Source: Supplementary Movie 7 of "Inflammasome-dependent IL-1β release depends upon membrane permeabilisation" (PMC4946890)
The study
The authors ask how macrophages release the inflammatory protein IL-1β, which does not use the usual ER–Golgi secretion route. One of their tools is punicalagin, a complex plant polyphenol, and they test what it does to the plasma membrane.

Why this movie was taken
It belongs to a pair of movies (6 and 7) following membrane patches in living mouse macrophages primed with LPS (1 µg/ml, 4 h), one untreated and one given punicalagin. This is taken to be the punicalagin one, from the file order and the red "PUN" label. Cells were stained for 30 min with cholera toxin B-Alexa Fluor 647, which the authors use to mark cholesterol-rich rafts. It is a single widefield fluorescence view shown in inverted grey, so darker means more label. "PUN" is absent in the first frame and present in the last; it presumably marks punicalagin (25 µM) being added during filming. The printed clock runs from 00:00 to 63:00, probably min:s, so about 30 s per frame over 127 frames. The scale bar length is not stated for this movie.

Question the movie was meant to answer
How does the cholera toxin B label behave over time, and does its behaviour differ before and after punicalagin is added?

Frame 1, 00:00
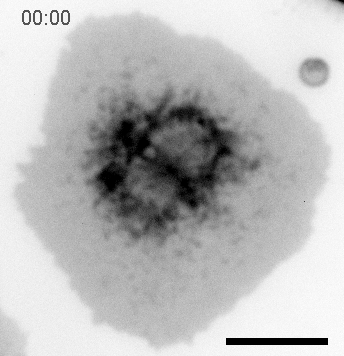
This is a living, LPS-primed mouse macrophage. From other work, priming makes such cells stock cytosolic pro-IL-1β, which lacks the signal for ER–Golgi export, so mature IL-1β must cross the plasma membrane some other way. That makes the membrane's organisation worth probing. Cholera toxin B is pentameric and binds up to five GM1 gangliosides, lipids that favour cholesterol-rich ordered domains. It therefore reports GM1 and only indirectly rafts, and it can itself cluster GM1. Bound toxin is normally endocytosed and carried to endosomes and, in part, the Golgi. Punicalagin, not yet marked as present, will test whether this membrane's lateral organisation or traffic can be altered.

At the start the cell is widely spread, with a thin, slightly ragged lamella. Its label there is nearly even, with only faint puncta, as expected if rafts are mobile and too small to resolve. Much stronger label clumps around two paler oval areas, probably two nuclei, with a small unlabelled vacuole between them. This is probably toxin internalised during the 30 min staining and gathered in perinuclear endosomes and Golgi, although widefield also sums surface folds over the thicker cell centre. So there is a baseline of continuous surface label plus an apparent internal pool, with no large surface patches.

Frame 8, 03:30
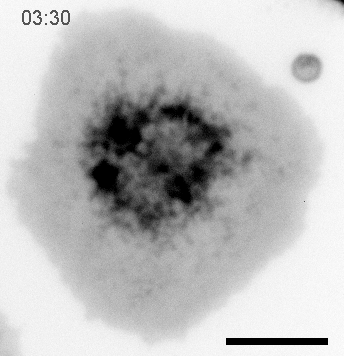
The macrophage's cholera toxin B-bearing membranes are in continual motion before any punicalagin. The bulky perinuclear clumps keep their places, but the smaller puncta around them rearrange from frame to frame, so that within two minutes much of their pattern is replaced. That is the behaviour expected of toxin-loaded endosomes carried by motors, although mobile clusters at the surface would look similar. The two clumps on one flank and one between the presumed nuclei look denser and more compact, probably as neighbouring compartments gather.

Total label around the nuclei rises by only a few per cent, no more than label over the lamella does. Net inward delivery is therefore not shown, although clipping of the densest clumps could hide some. The apparent darkening comes mainly as the cell blurs at 01:00 and sharpens again at 01:30.

The lamella stays spread, with even label and only faint puncta. Cross-linking of GM1 by the toxin has not, by itself, gathered the surface label into large patches.

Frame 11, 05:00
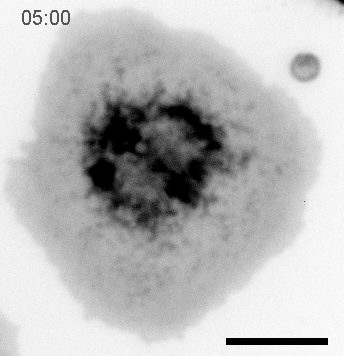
The macrophage keeps shuffling its small toxin-bearing compartments while its main perinuclear deposits stay put, still without marked punicalagin. Puncta around the ring and across the broad zone outside it change their arrangement over this interval, whereas the arc beside one presumed nucleus, the lobes between the nuclei and the flank deposit remain recognisable. A stable endosome and Golgi pool exchanging with mobile vesicles would look like this.

Separate deposits along the arc appear to join, and those between the nuclei broaden. But the whole cell brightens together, lamella included, and more of the pool is clipped, so the joining need not mean fusion or delivery.

More fine puncta stand out in the lamella. They could be early endosomes loaded with toxin-bound GM1 or small clusters at the surface; this view cannot separate them. The surrounding surface label shows no loss, and the cell stays spread. Moving, fine graininess belongs to the untreated baseline, but large surface patches do not.

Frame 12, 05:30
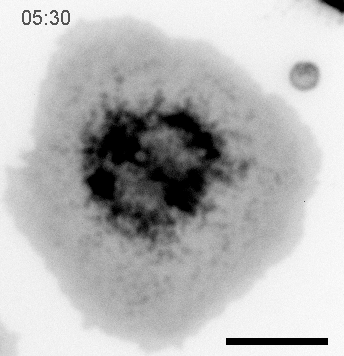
The macrophage shows no new behaviour over these 30 s. The cell, its neighbours and the small round body beside it all shift together by the same amount, so the field moved and the cell did not migrate. Within the cell, the perinuclear deposits keep their arrangement around the two presumed nuclei, and the small unlabelled vacuole persists beside them. Most puncta can still be matched across this single step, with the small displacements that have been adding up to a new pattern over minutes. That fits a settled endosome and Golgi pool surrounded by mobile compartments.

The deposits between the nuclei close more of their gaps, but the lamella brightens slightly at the same moment, so this is weak evidence for further toxin delivery.

The lamella stays spread, with nearly even surface label and no large patches. Punicalagin is still not marked, so this remains baseline. The displacement itself says nothing about a membrane response.

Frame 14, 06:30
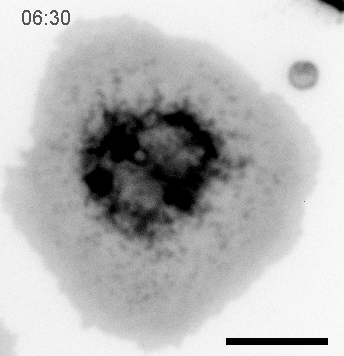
The macrophage ends its untreated baseline with its fine toxin-bearing puncta still on the move. Over the four minutes up to now their pattern has changed so much that its similarity to the earlier one is only about 0.3 to 0.5 in the outer cytoplasm and two thirds nearer the ring, far below the match between successive frames. Endosomes carried along the cytoskeleton would produce this; mobile surface clusters could contribute.

The larger deposits do not share this mobility: the arc, the lobes between the nuclei and the flank deposit hold their places beside the vacuole. They pale slightly at 06:00 and darken again at 06:30, but the lamella does the same, so this is a brightness fluctuation rather than loss and regain of toxin. Because the densest lobes are clipped, further consolidation cannot be judged.

The cell stays spread with a nearly still edge. Surface label shows no loss and no large patches. The baseline against which to judge the drug is therefore mobile puncta around a stable pool.

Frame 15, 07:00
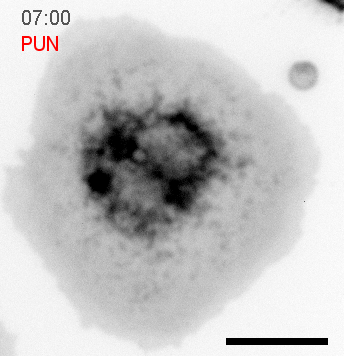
Punicalagin is now marked as present, and the first change is a fall in cholera toxin B fluorescence, with no structural response yet. Signal drops by about a fifth over the lamella and also falls over the perinuclear deposits and the separate round body. Toxin moving inward would not dim surface and interior together. A second macrophage in the same study dims after its punicalagin label appears, whereas one given ATP alone does not dim when ATP is marked. The drop is therefore probably linked to the drug, perhaps through quenching of the dye or altered binding, although an optical change at addition cannot be excluded here.

The deposits keep their places around the presumed nuclei and vacuole. Gaps reopen in the arc and between the nuclei because fewer of them are clipped, so their earlier joining need not have been endosomes merging.

The cell stays spread with the same outline, the round body keeps its size, and surface label remains nearly even. Later intensities should be compared with this changing level.

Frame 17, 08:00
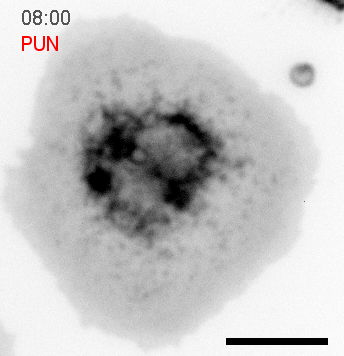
The first structural responses appear within a minute of marked punicalagin: the puncta begin to slow and the round body beside the cell shrinks. Fine toxin-bearing puncta match their positions of a minute ago better than over any earlier minute, in the outer cytoplasm and near the ring alike. Motor transport may be failing, or the membranes may be becoming tethered; the slowing is only just beginning.

The round body loses about a seventh of its diameter by 07:30 and a little more by 08:00, while its rim stays equally sharp, so this is real shrinkage rather than focus. If it is a membrane-bound vesicle or bleb, it has probably lost water or membrane. Micromolar drug adds negligible osmotic pressure, so a direct action on its membrane is possible, though added medium could contribute. The macrophage, held spread on its substrate, keeps its outline.

Signal over the lamella and perinuclear pool rises and falls together at 07:30 and 08:00, so neither delivery nor loss of toxin is needed. Surface GM1 forms no large patches.

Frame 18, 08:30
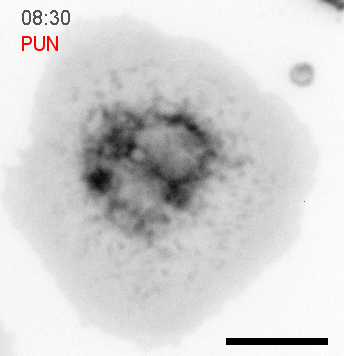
The macrophage's cholera toxin B signal drops sharply again, by about a third over the lamella, while its toxin-bearing membranes continue to slow. The loss is shared by the lamella, the perinuclear deposits and the round body. Endocytosis or recycling should redistribute label between surface and interior, not lower both within 30 s. A second macrophage given punicalagin loses more than half its lamellar signal over the same first two minutes, so a drug-linked loss such as quenching is more likely than a chance change of illumination. Punicalagin is large and polar, so how internal label could be affected so quickly is unclear; altered optics or some toxin detaching may also contribute.

With less clipping, the pool between the nuclei resolves into several adjoining lobes, consistent with clustered endosomes or Golgi elements rather than one fused mass. The flank deposit remains the densest. Fine puncta keep their positions better than before the drug. The round body stays small. The lamella keeps its outline and otherwise even label, with no large patches.

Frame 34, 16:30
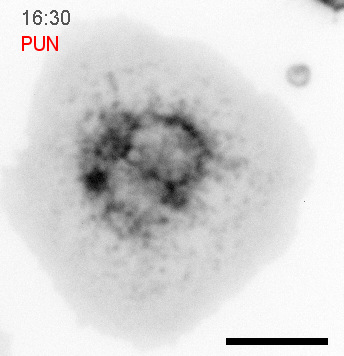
The macrophage's toxin-bearing membranes settle into near-immobility over the ten minutes after punicalagin is marked. Before the drug, the fine puncta lost much of their pattern within four minutes; now four minutes leaves roughly three quarters or more of it intact, and the match improves through the interval. The slowing began within a minute or so of the mark, so the drug is its likely cause. In a second macrophage given punicalagin the puncta also stop within about two minutes, whereas in an untreated one they keep rearranging.

The arc, lobes, flank deposit and vacuole hold their arrangement. They blur together until about 13:00 and sharpen abruptly at 13:30 with the same puncta in place, so focus wandered and endosomes did not disperse and regroup. That also shows that focus alone does not scramble the pattern.

Signal bottoms out at 09:00, recovers slightly and then holds, which argues against progressive toxin shedding. The round body keeps its reduced size. The lamella stays spread, without large patches. Puncta outside the ring, some in a short streak, are now fixed landmarks.

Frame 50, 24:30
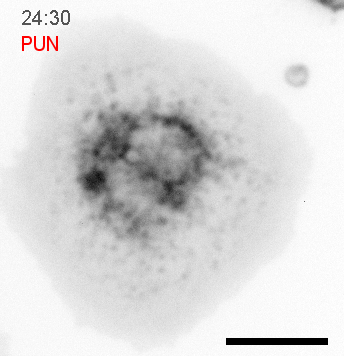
The macrophage now looks strikingly static, as if both its membrane and its endosomes were held in place. Individual fine puncta, including those in the short streak, keep their spacing for eight minutes, apart from a small drift shared with the round body. Similarity of the pattern over four minutes is now about 0.8 to 0.95, against 0.3 to 0.7 before punicalagin. In an untreated macrophage filmed the same way, it stays below 0.6 even late in its hour. The edge was already nearly still before the drug, so it is the puncta that report the change.

Punicalagin is therefore the likely cause of the arrest. Large polyphenols of this kind can bind and cross-link proteins, and in other work punicalagin is described as membrane-stabilising and blocks IL-1β release and dye entry (PMC6544845). A stiffened membrane or failed motor transport could each give this picture.

Cholera toxin B signal fades gradually across lamella and deposits, better explained by bleaching than by redistribution. Surface GM1 still forms no large patches.

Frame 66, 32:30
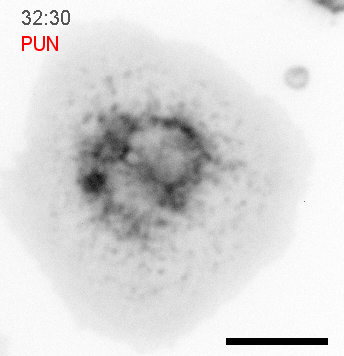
The macrophage remains nearly motionless about 25 minutes after punicalagin is marked. The same fine puncta, including the short streak, keep their spacing beyond a small drift shared with the round body, and the lamella neither ruffles nor retracts. Puncta in the outer cytoplasm and deposits near the nuclei are held equally, which suggests a shared cause: failing actin and motor activity, a stiffened cytoplasm, or a fixative-like effect of the polyphenol. A passing chill from added medium should have worn off, and an untreated macrophage imaged for as long keeps its puncta moving, so imaging alone is not enough to cause this.

One lobe between the presumed nuclei softens into haze, but the round body also blurs, so focus explains this better than endosomes dispersing. The arc, flank deposit and vacuole hold their places.

Surface GM1 stays nearly even, without large patches. An even label looks the same whether its molecules diffuse or are frozen, so lipid mobility in the surface remains untested; it is the discrete puncta whose mobility has been lost.

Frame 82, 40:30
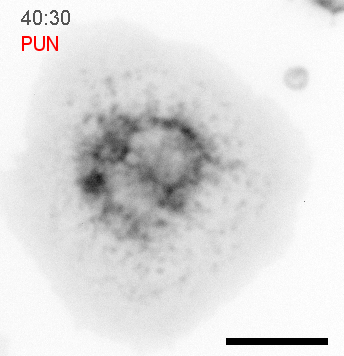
The macrophage stays in the same arrested state about 33 minutes after punicalagin is marked. The short streak of puncta, the dense flank deposit, the arc and the vacuole all keep their places, and the lamella still neither ruffles nor retracts. The arrest shows no sign of reversing, so it is not a transient reaction to adding fluid. A sustained effect of the polyphenol on membrane, cytoskeleton or energy supply fits best, since motion fell off at the drug's arrival rather than gradually as expected from light damage. The cell shows no blebbing or ballooning, so there is no sign of lytic death, but the stillness alone cannot show that it remains metabolically active.

The perinuclear pool blurs toward 39:00 and regains its lobes and gaps by 40:30, which supports reading the earlier haze as focus rather than dispersing endosomes. Label fades slightly across lamella and deposits, again consistent with bleaching. Surface GM1 remains nearly even, without large patches.

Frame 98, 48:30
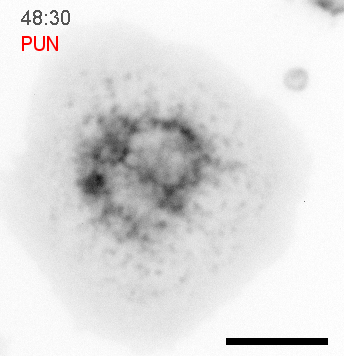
The macrophage stays in its arrested state about 41 minutes after punicalagin is marked, and nothing in its membrane or endosomes clearly reorganises. The arc, the lobes between the presumed nuclei, the flank deposit and the vacuole keep their places. Most recognisable puncta also hold their spacing, with any shifts too small to separate from noise and focus. The perinuclear pool softens, then regains its contrast by 48:30, again without lasting rearrangement.

Vesicles floating freely would jostle apart over eight minutes even without motors. The puncta are therefore probably tethered, held in a stiffened cytoplasm, or attached to the surface. In other cells, energy depletion or cross-linking can immobilise cytoplasm this way, but neither is shown here.

The lamella still carries nearly even cholera toxin B signal, fading only slightly alongside the deposits. With no visible shift of label inward, net uptake looks very low, although bleaching could hide a small transfer. Surface GM1 still forms no large patches.

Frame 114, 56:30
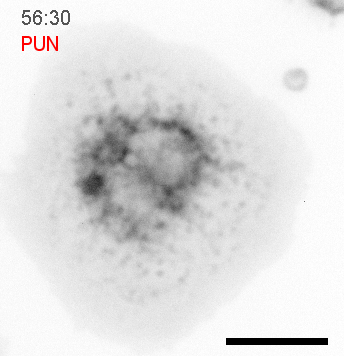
The macrophage stays arrested about 49 minutes after punicalagin is marked, with no lasting reorganisation of its membrane or endosomes. The arc, the lobes between the presumed nuclei, the flank deposit and the short streak of puncta hold their places, and the lamella still neither ruffles nor retracts.

The small unlabelled vacuole gradually stands out with a rounder, clearer rim, while the lobe beside it softens. It does not clearly enlarge, and nearby puncta sharpen too, so a slight focus change explains this better than the vacuole swelling or gaining toxin-bound GM1. A persistent, unswollen vacuole and an intact outline also give no sign of gross osmotic failure, though small membrane leaks would be invisible here.

Cholera toxin B signal remains nearly even over the lamella, without large patches or a visible shift inward. Punicalagin's effect is thus on the mobility of toxin-bearing membranes rather than on coarse GM1 clustering. Whether the surface lipids themselves are also immobilised cannot be read from an even label.

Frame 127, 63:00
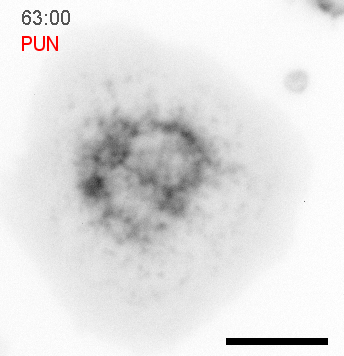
The macrophage ends the movie still arrested, about 56 minutes after punicalagin is marked. Between 58:30 and 60:00 the lamella's puncta fade and the vacuole loses its clear rim, while gaps between the perinuclear lobes sharpen and the flank deposit looks less round. These changes come with a small shared shift of cell and round body, so the focal plane probably moved within the thick cell centre. The puncta then likely sit in a different plane from the perinuclear pool, and neither their loss by fusion or recycling nor collapse of the vacuole need be invoked. Most can still be matched to their earlier positions.

The arc, lobes and flank deposit keep their places, and surface GM1 stays nearly even, without large patches. Cholera toxin B therefore differs before and after the drug in movement rather than in coarse organisation: puncta that rearranged within minutes beforehand have since held their pattern. Because the onset coincides with punicalagin and untreated puncta keep moving, the drug is the likely cause; whether membrane stiffening, cross-linking or loss of motor activity mediates it is not shown.

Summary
This LPS-primed macrophage is the kind of cell that, from other work, stocks pro-IL-1β and must pass the mature form across its plasma membrane without ER–Golgi export. Cholera toxin B binds GM1 there, reporting rafts only indirectly, and is then endocytosed. At 00:00 the spread lamella carries nearly even label, while a strong pool, probably endosomes and Golgi, surrounds two presumed nuclei.

From 00:00 to 06:30 fine toxin-bearing puncta keep rearranging around this stable pool. The pool looks denser, but the lamella brightens as much and the deposits are clipped, so net delivery is not shown. From the punicalagin mark (07:00 to 09:00), signal falls by about half over cell and neighbouring round body, the round body shrinks by nearly a fifth in diameter, and the puncta slow.

By about 16:30 the puncta are nearly immobile, and they stay so to 63:00. The edge, already quiet, neither ruffles nor retracts. Label fades by a further quarter to two fifths, probably through bleaching. No large surface patches or lytic collapse appear.

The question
Yes: the label's movement changes, while its coarse layout does not. Before the drug (00:00 to 06:30) the fine puncta lose much of their pattern within four minutes (similarity about 0.3 to 0.7). Their slowing is detectable by 08:00, and from 16:30 onward four minutes leaves the pattern largely intact (about 0.8 to 0.97). A focus jump at 13:30 does not scramble it. In the untreated macrophage of Movie 6 the puncta keep rearranging for an hour, and in a second macrophage given punicalagin (Movie 9) they stop within about two minutes. Punicalagin is therefore the likely cause of the arrest, though these are single cells and no vehicle addition was seen. The even lamellar label, without visible large patches before (06:30) or after (08:30, 40:30, 63:00), cannot reveal lipid diffusion, and weak patchiness could be missed.

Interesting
Perinuclear and outer puncta stop together within minutes of a large, polar polyphenol arriving outside. Surface cross-linking alone would not obviously halt internal endosomes, so energy or motor failure, or a stiffened cytoplasm, is possible. I am confident of the arrest, not its mechanism. ATP imaging, tracking of organelles not labelled by toxin, washout and vehicle controls would separate these; FRAP would test surface lipid mobility.

The round body shrinks in one abrupt episode between 07:00 and 08:30, keeps a sharp rim and stays small. It has probably lost water or membrane. Confidence in the shrinkage is high, in its cause low; z-stacks of isolated vesicles with punicalagin or vehicle would test it.

Fluorescence falls at punicalagin addition here and in Movie 9, but not when ATP alone is marked in Movie 8. Dye quenching or toxin displacement are candidates, at moderate confidence; measuring labelled toxin with the drug in solution and on fixed cells would distinguish them.

The macrophage may be binucleate, with its toxin pool around and between both nuclei. Confidence is low to moderate; a DNA stain would test it.

